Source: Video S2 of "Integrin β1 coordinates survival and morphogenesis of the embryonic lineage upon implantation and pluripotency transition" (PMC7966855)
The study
The authors ask what the adhesion receptor integrin β1 does in the embryonic lineage around implantation. They derive mouse embryonic stem cells with a floxed integrin β1 gene (fl/fl, used as wild type), delete it with Cre (Δ/Δ, mutant), and grow both in 3D as small clusters.

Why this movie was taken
It shows live mutant (Δ/Δ) cells, as a companion to a film of fl/fl cells. The cells stably express E-cadherin-GFP, a cell-cell adhesion protein, apparently displayed in magenta. They sit in Matrigel in N2B27 medium without 2iLIF, so they leave naive pluripotency. Left: fluorescence alone on black; right: the same field with fluorescence over a grey transmitted-light image. Leica SP8 confocal, 63x oil objective, z-resolution 1 µm, one time point every 10 min, starting 24 h after seeding. No clock or scale bar is visible in the two frames seen.

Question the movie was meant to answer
How do cells lacking integrin β1 behave over time in 3D culture, in shape and division, and where is E-cadherin found?

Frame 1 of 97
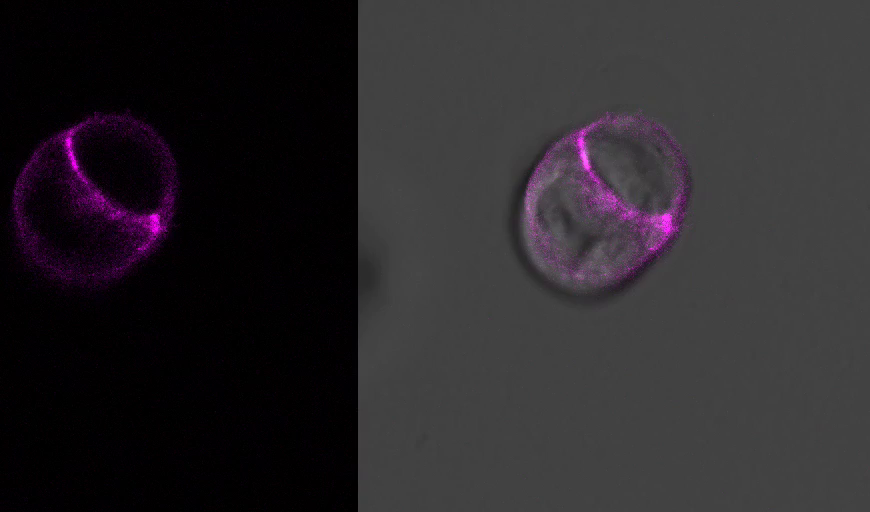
Two mouse embryonic stem cells, about a day after seeding in Matrigel, are held together by E-cadherin, which binds its counterpart on the neighbouring cell and links through catenins to cortical actin. E-cadherin-GFP is strongest along their single shared boundary, especially near its two ends, and much weaker on the matrix-facing surfaces, so adhesion has already been established. In other work, contractile actin is richest at the rim of such contacts, which may explain the bright ends.

The boundary bows into the larger cell, so the smaller one probably has the higher cortical tension or internal pressure. The hazy signal on the larger cell's side could be an intracellular E-cadherin pool or a contact tilted through the optical section. The dark interiors are largely nucleus and cytoplasm with little E-cadherin; no lumen is evident.

Normally, integrin β1 binds laminin in the Matrigel and tells each cell which side is basal. As cells leave naive pluripotency, they then orient their apical sides inward, forming a rosette that opens a lumen. These cells, taken to be Δ/Δ from the file order, should lack that cue. The film asks whether cell-cell adhesion alone can organise the cluster as its cells divide.

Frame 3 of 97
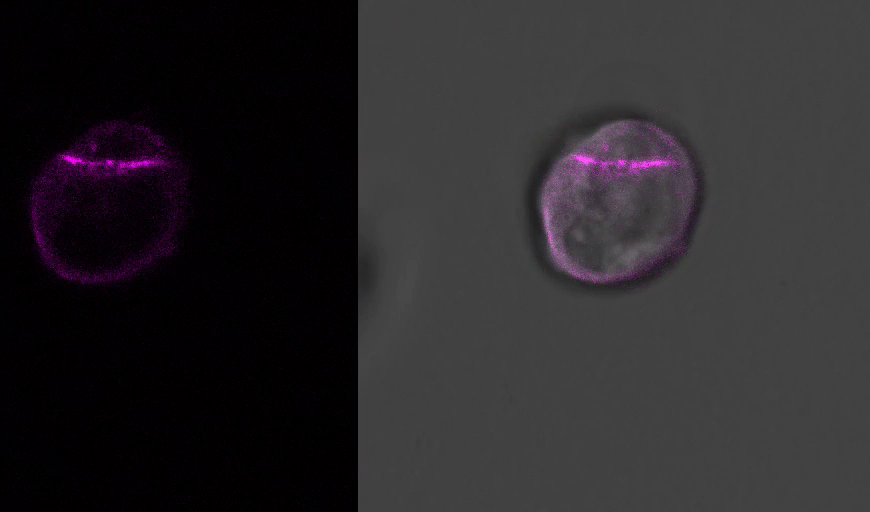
The two cells stay bound together while their contact reorients, turning by roughly 45° and straightening within about 20 minutes. The pair is probably rolling within the Matrigel as its cortices contract, perhaps because cells without integrin β1 grip the matrix weakly. The contact in the companion fl/fl pair turns by only a few degrees over the same time, which fits that idea, although one pair of each kind cannot settle it. The smaller cell's profile shrinks to a shallow cap, too quickly for growth or loss of volume to be likely, so the pair has probably also tilted through the optical section. A small bulge rises at the surface midway and is gone 10 minutes later, perhaps a bleb.

E-cadherin breaks into puncta along part of the contact midway through, then forms a sharper, nearly continuous line with a few clusters. This could be cadherin clustering under changing tension, or simply a contact now seen more edge-on. The haze has largely faded, which favours a tilted contact over a stable intracellular pool. The lost curvature means the earlier inference of higher tension or pressure in the smaller cell is insecure. Neither cell has divided.

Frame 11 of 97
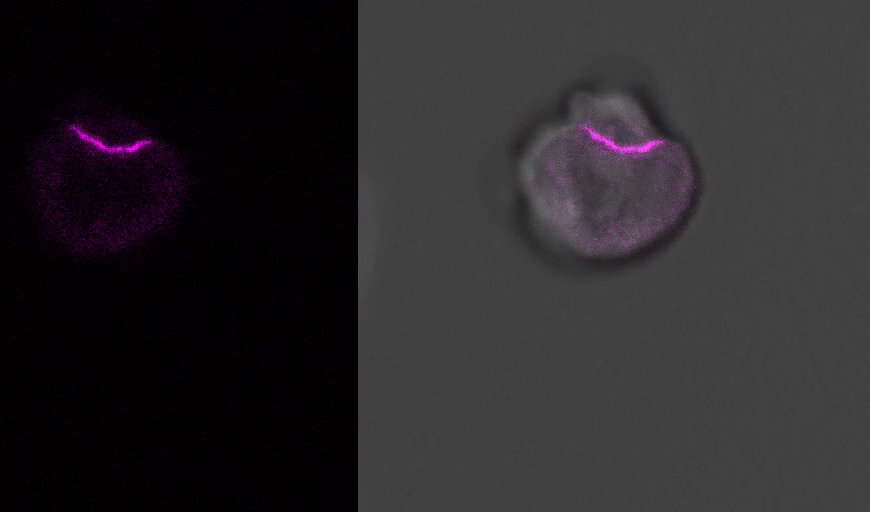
The two cells stay bound by E-cadherin while their surfaces become active and their contact bends. The broken contact becomes a continuous line within about 10 minutes, so the earlier puncta did not mark lasting loss of adhesion. It then bows into the larger cell again, which makes higher tension or pressure in the smaller cell plausible once more, though tilt still confuses this.

From about 40 to 50 minutes in, small protrusions rise from the surface, probably blebs where contractile cortex lets membrane bulge out. Weak matrix anchorage without integrin β1 could favour this, but mitotic rounding or stress could too. At 70 minutes the contact appears split, with a hooked side branch; 10 minutes later it is a single, shorter, curved line. A transient membrane fold in the imaged plane is likelier than a new cell boundary, and no completed division is visible. The smaller cell now protrudes beyond a notched outline, suggesting partial loss of compaction. E-cadherin dims on outer surfaces, perhaps partly through defocus.

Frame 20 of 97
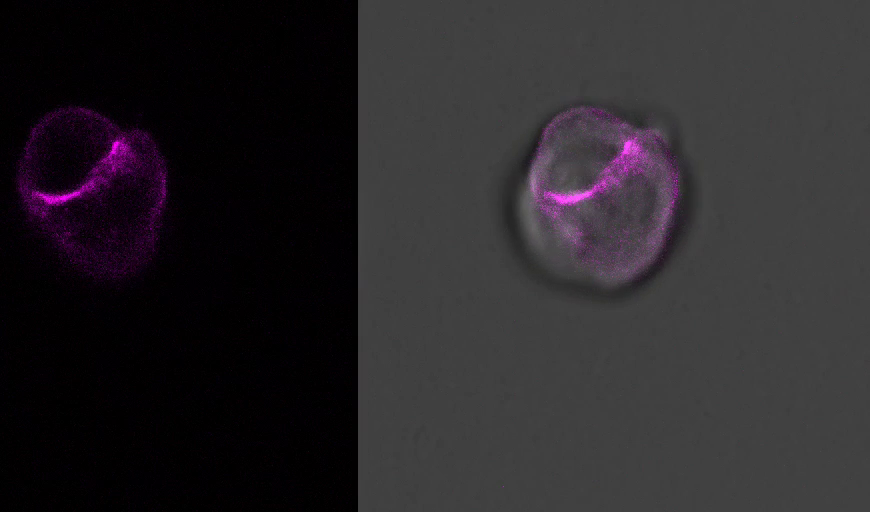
The two cells keep their E-cadherin adhesion while the pair rolls and its surfaces bleb. At 10 minutes the bright contact leaves the section and the smaller cell can no longer be made out, so that only the larger cell's weakly labelled outline is seen. A faint, patchy contact returns by 20 minutes, and by 30 to 40 it is a bright line again, now sloping the other way. The pair has probably rotated, because dismantling and rebuilding a junction this fast without the cells separating is less likely, and a whole cell cannot vanish and return. The smaller cell's growing profile fits the same tilt better than real growth.

The longer contact bows into the larger cell, again consistent with higher tension or pressure in the smaller one. E-cadherin concentrates toward its ends, with haze on the larger cell's side that could be an oblique contact or an internal pool.

Blebs appear on the smaller cell, then on the larger cell's flank, and largely retract within 10 to 20 minutes, pointing to contractile, weakly anchored cortex. The outline becomes smoother again, so the earlier protrusion was probably blebbing rather than lost compaction. No division or lumen is evident.

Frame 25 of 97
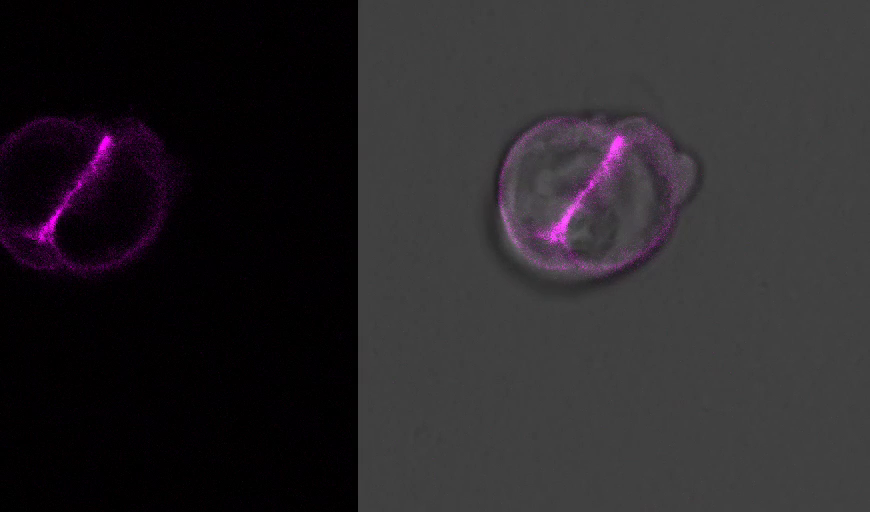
The cells settle into a flatter, E-cadherin-rich contact while their outer cortex keeps blebbing. The haze seen earlier gives way to a continuous line within 10 minutes, which favours an oblique contact over an internal pool. The contact then straightens over about 40 minutes as the two profiles become nearly equal, so the tension or pressure difference has either evened out or partly reflected tilt. Its signal also thickens, especially at both ends, through cadherin recruitment or a better-aligned section.

At one end, E-cadherin forks into a three-way junction around a wedge that persists through several time points. A third cell, or a lobe of one of these two, probably lies partly beneath them, so the earlier count of two cells may be too low. No division producing it is visible.

Blebs rise and retract near the opposite end, and a new one bulges from the flank. A round body inside one cell near the fork could be a vacuole or a nuclear feature; without an E-cadherin boundary around it, its position gives no evidence of a shared lumen.

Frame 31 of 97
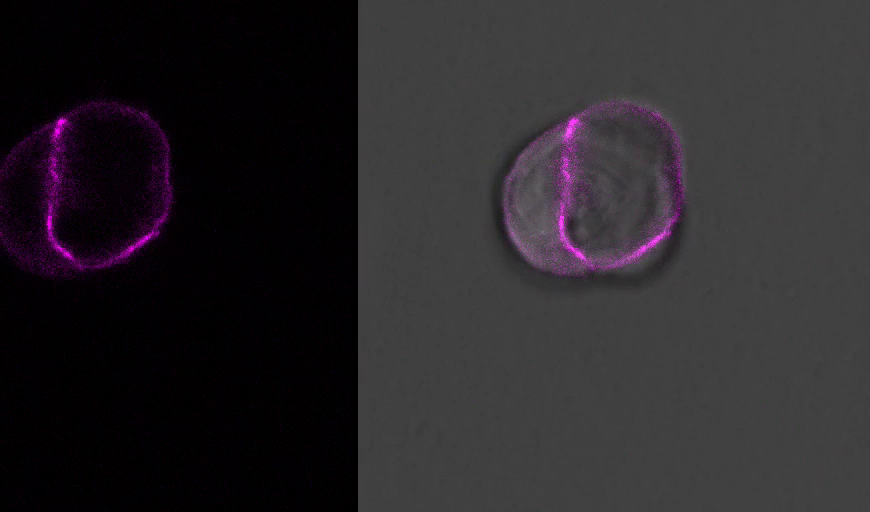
The cells stay bound by E-cadherin while the cluster keeps turning. Their main contact swings by about 25° in 40 minutes and about 35° in an hour, and bows into the neighbour of the blebbing cell. That cell's profile enlarges and rounds, perhaps from higher tension or pressure, early mitotic rounding or simply tilt; no division is visible.

The three-way junction sharpens at 10 minutes, then blurs and leaves the section by 40 minutes, probably as the cluster rolls. At 60 minutes, E-cadherin brightens along a short stretch of the rounded cell's outer edge, nearly matching the main contact. A pale body lies just outside it in transmitted light, so this is probably another cell-cell contact coming into view. It strengthens the case for a third cell or lobe, though local cadherin clustering beside a bleb is possible.

A large flank bleb, faintly outlined by E-cadherin, stands out at 30 minutes and retracts within 10, showing that the cortex can still reseal and contract. No lumen is evident.

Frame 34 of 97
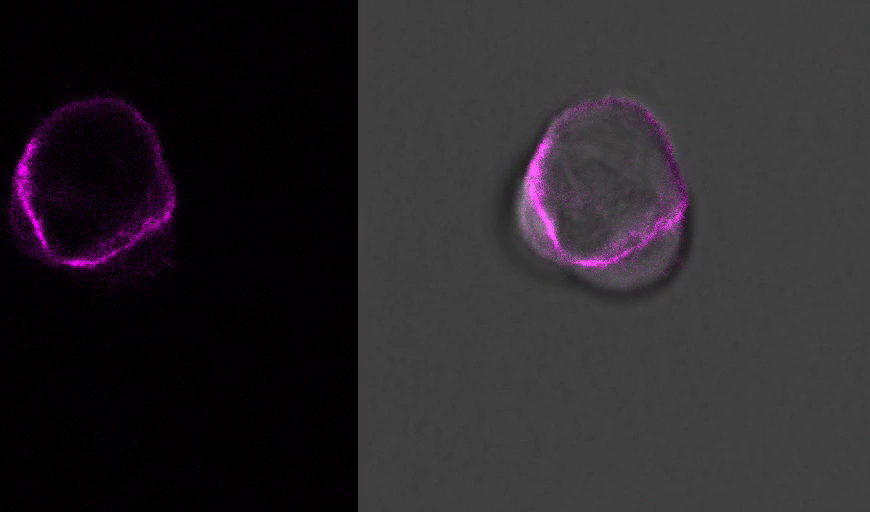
The rounded cell now adheres along two E-cadherin-rich faces, one to its original neighbour and one to the pale body outside its edge. The second face lengthens within 10 minutes and meets the first at a sharp corner. The pale body persists and enlarges over 30 minutes with faint E-cadherin signal in it, unlike the earlier blebs, which retracted. A third cell is therefore more likely, and a notch separates it from the original neighbour by the end, although one cell lying beneath and showing on both sides remains possible.

That neighbour shrinks to a crescent as the pale body grows, best explained by the cluster still rolling. The original contact disperses midway along its length at 10 minutes, kinks at 20, and is a bright line again by 30, so it probably tilted or buckled rather than came apart. The newer contact broadens late, probably from tilt. No division or lumen is visible.

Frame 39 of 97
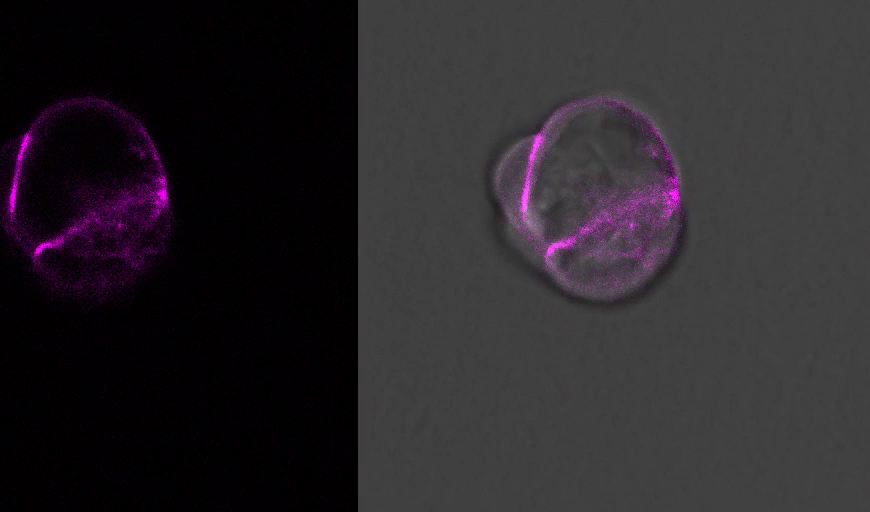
The cells stay bound by E-cadherin as the cluster keeps turning, and the rounded cell's two contacts now behave differently. One shortens and straightens into a crisp line as its neighbour emerges as a distinct bulge. A weakly labelled stretch of membrane separates it from the other contact, where they previously met at a corner. This strengthens the case for a third cell, although the bulges could still join out of plane.

The other contact alternates between a speckled band and a sharper line, then slants into the cluster as the adjoining cell occupies more of the section. It is probably tilting, so E-cadherin is partly seen face-on: the speckles fit adhesion clusters within a sheet, although vesicles could contribute. Its inward shift could also reflect pressure from that adjoining cell.

A flank bleb appears at 10 minutes and retracts by 20, so the cortex remains contractile. The new-looking partition is probably this existing contact; no division or lumen is evident.

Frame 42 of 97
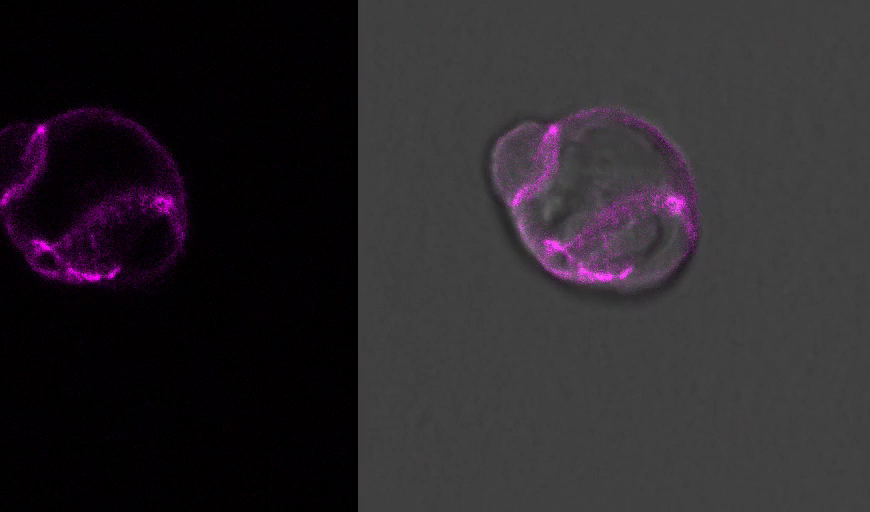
The cluster keeps its E-cadherin contacts while rolling, which brings a more complex junction into the section at the rounded cell's lower side. Within 10 minutes a second E-cadherin arc appears beyond the speckled contact. It moves outward and sharpens into a bright line near the matrix-facing edge by 30 minutes, with diffuse signal between it and the original contact. This supports a slanted sheet of adhesion seen partly face-on, and the second edge suggests another cell or lobe overlapping here. A new partition is less likely, as no division is visible.

At one corner, E-cadherin comes to surround a small dark pocket. This could be the tip of a neighbouring cell, a gap where cells meet or a membrane fold. Its edge position and E-cadherin-rich border do not suggest a central lumen.

The opposite bulge rounds up, and its contact alternates between straight and bowed before curving into the rounded cell. The bulge may have higher tension or pressure, or the contact may be tilting.

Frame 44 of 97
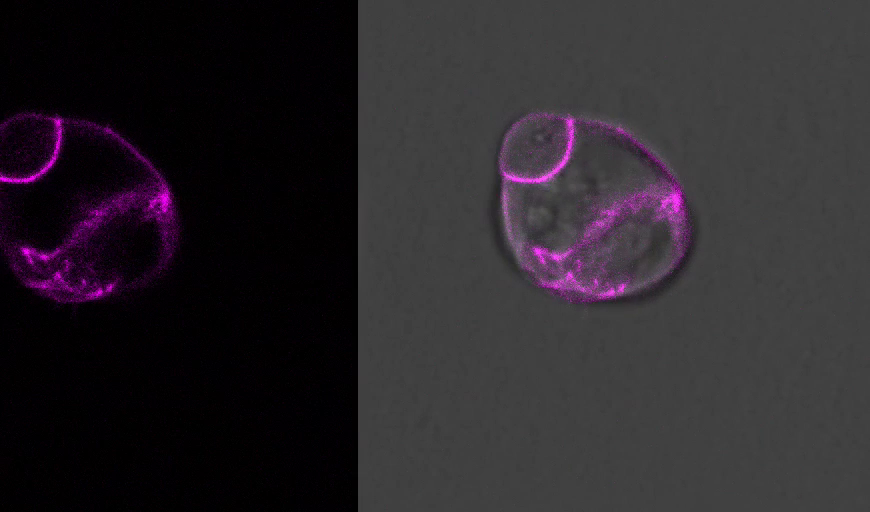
The small cell at the cluster's edge settles deeper into the rounded cell as their E-cadherin contact resolves from a wavy, hazy band into a thin, bright arc within 20 minutes. Its curve into the rounded cell persists even when the contact is sharp and probably edge-on, which strengthens the case for higher tension or pressure in the small cell. The notch between them shallows, suggesting tighter adhesion, though continued rolling could contribute. E-cadherin now spans this boundary from surface to surface, favouring a separate cell, although a connection out of plane remains possible.

At the opposite side, the dark pocket widens at 10 minutes, then gives way to scattered E-cadherin puncta and short strands. A neighbouring cell's tip or membrane fold probably passed through the section; this is not a stable lumen. The adjacent contact stays broad and oblique, while the rounded cell's free flank flattens, perhaps under cortical tension. No division is visible.

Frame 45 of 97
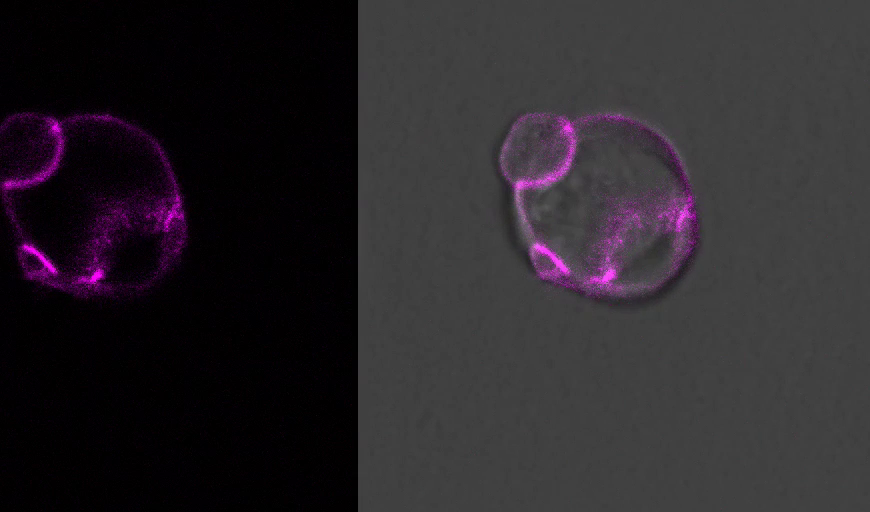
The cluster stays joined by E-cadherin while it shifts or tilts again, and its small outer cell rounds up. The notches beside that cell deepen within 10 minutes, so the tighter adhesion suggested last time has not lasted. Its contact remains continuous but thicker and softer, probably because it has tilted. The persistent inward curve still fits higher tension or pressure in the small cell.

At the opposite side, the long slanted contact now looks like two separate ones. A small pocket reappears at the edge, bounded by a straight, E-cadherin-rich line, so the earlier pocket had probably not simply passed out of the section for good. It could be a cell tip, lobe or fragment. The rounded cell's interior now reaches toward the outer surface between this pocket and the larger neighbour, whose own border is broad and hazy, as expected for adhesion seen partly face-on. The pocket and neighbour may still join out of plane. No division or central lumen is visible.

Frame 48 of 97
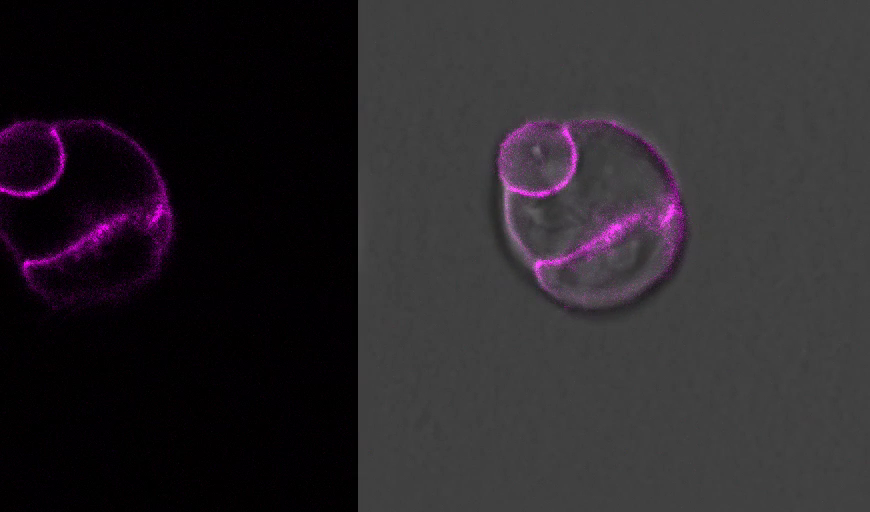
The lower neighbour now meets the rounded cell along one E-cadherin contact, so the pocket noted earlier was probably a lobe of this neighbour rather than a separate cell. The pocket's outline is lost within 10 minutes, speckled E-cadherin bridges the two parts through 20, and by 30 a bright line runs nearly surface to surface with one undivided profile beneath it. Continued rolling, or the lobe filling out, could bring the joined part into the section; rapid fusion of two cells is unlikely. A short, bright spur persists where the contact meets the far edge, perhaps a membrane fold or another overlapping surface.

The small outer cell stays nearly circular, and its contact sharpens while still curving into the rounded cell, again fitting higher tension or pressure. Its interior carries more diffuse E-cadherin signal than the rounded cell's, possibly from internal protein or a section grazing its membrane. No division or central lumen is visible.

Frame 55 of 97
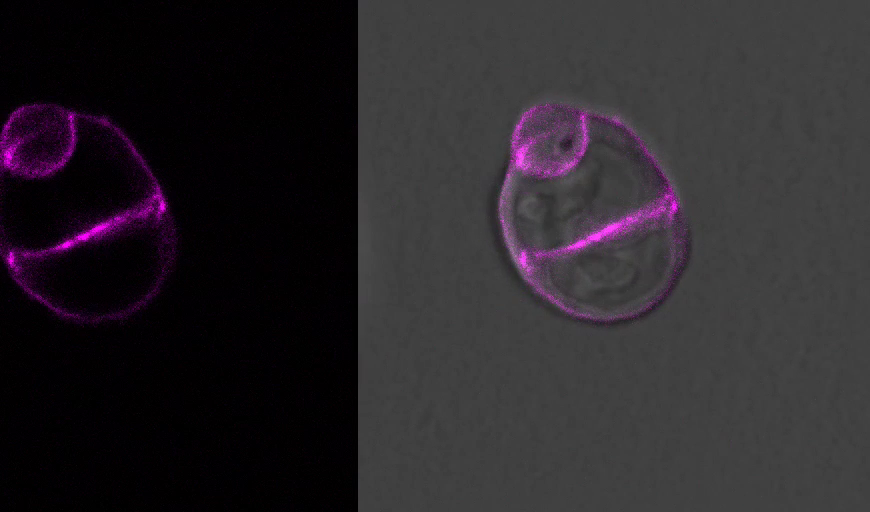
The two larger cells settle into one straight, E-cadherin-rich contact, with smooth outlines, nearly matched profiles and little blebbing. The contact begins sinuous and hazy at its far end, sharpens from about 50 minutes, and by 70 runs almost surface to surface. The short spur shrinks to a bright spot at the junction's end, so it was probably an obliquely cut edge of this contact. The straightening suggests that tension or pressure is now balanced across it, though the cluster is still tilting. E-cadherin stays brightest midway along the contact, perhaps from clustering there or because that stretch stands most upright.

The small body remains attached, but its boundary blurs and sharpens as diffuse signal and bright streaks appear inside it, most clearly at 50 minutes. An inclusion inside it, refractile at first and dark from about 20 minutes as the focus through it shifts, persists. Internalised E-cadherin or a section grazing its membrane could explain the diffuse signal. With no clear nucleus, while nuclei show in both larger cells, it may be a degenerating cell or fragment rather than a healthy third cell. No division or central lumen is visible.

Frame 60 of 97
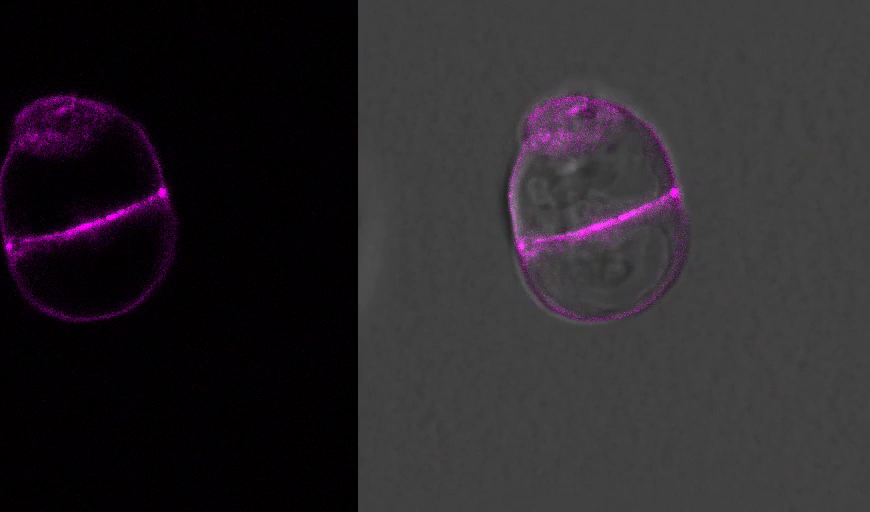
The two larger cells keep their straight E-cadherin contact while the small attached body flattens against the upper cell. The body's sharp, curved border holds for about 20 minutes, then breaks into speckled, diffuse signal by 30. By 50 minutes it is a broad, shallow cap, and the notches beside it have nearly gone. The cluster has probably rolled slightly, so that the body's contact is cut obliquely or face-on, although the body may also be spreading or losing cortical tension. Its dark inclusion remains, so it has not simply left the section. Degeneration is still possible, but diffuse E-cadherin alone does not show it.

The main contact briefly broadens into a hazy wedge at one end, then sharpens, and by 50 minutes it has turned by several degrees, with a bright spot at each end. Its middle stays brightest even where the line is sharp, which slightly favours local cadherin enrichment over tilt alone. The outer cortex stays smooth, with no clear blebs. No division or central lumen is visible.

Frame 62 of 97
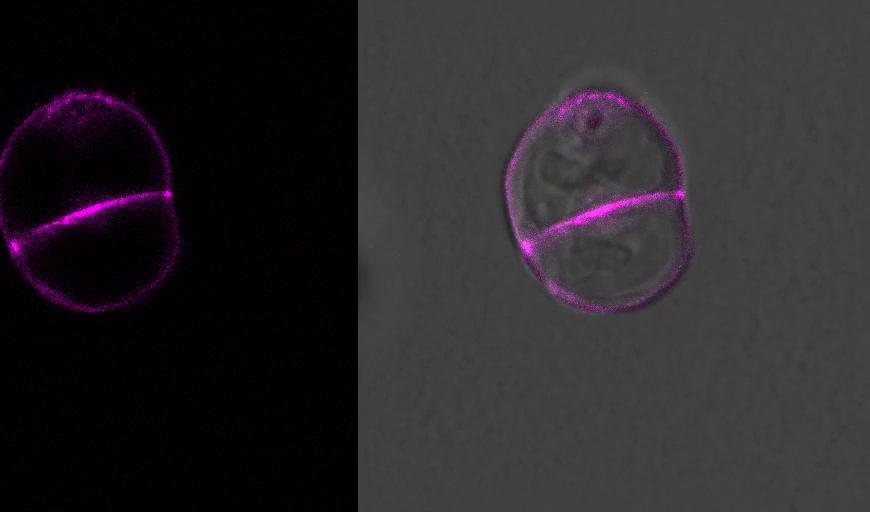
The small attached body leaves most of the section within 20 minutes, probably because the cluster rolls and carries it above or below the plane. At 10 minutes its E-cadherin contact reappears as a thin line cutting off a narrow sliver. By 20 minutes E-cadherin traces one smooth outline around the upper cell, with a brighter, beaded stretch and faint haze where the body sat, but transmitted light still shows a pale, out-of-focus bump beyond that stretch. The body is therefore probably still attached out of plane, and the earlier spreading or loss of tension is less likely than tilt. Its dark inclusion now appears within the upper cell's outline, which overlap in depth can explain; engulfment of a dying fragment is possible but not shown.

The main contact stays continuous and brightest midway, even as the cluster turns, which again favours local E-cadherin enrichment. It is straight at 10 minutes, then bows gently into the upper cell by 20, hinting at slightly higher tension or pressure below, or tilt. Neither cell divides, and no lumen is visible.

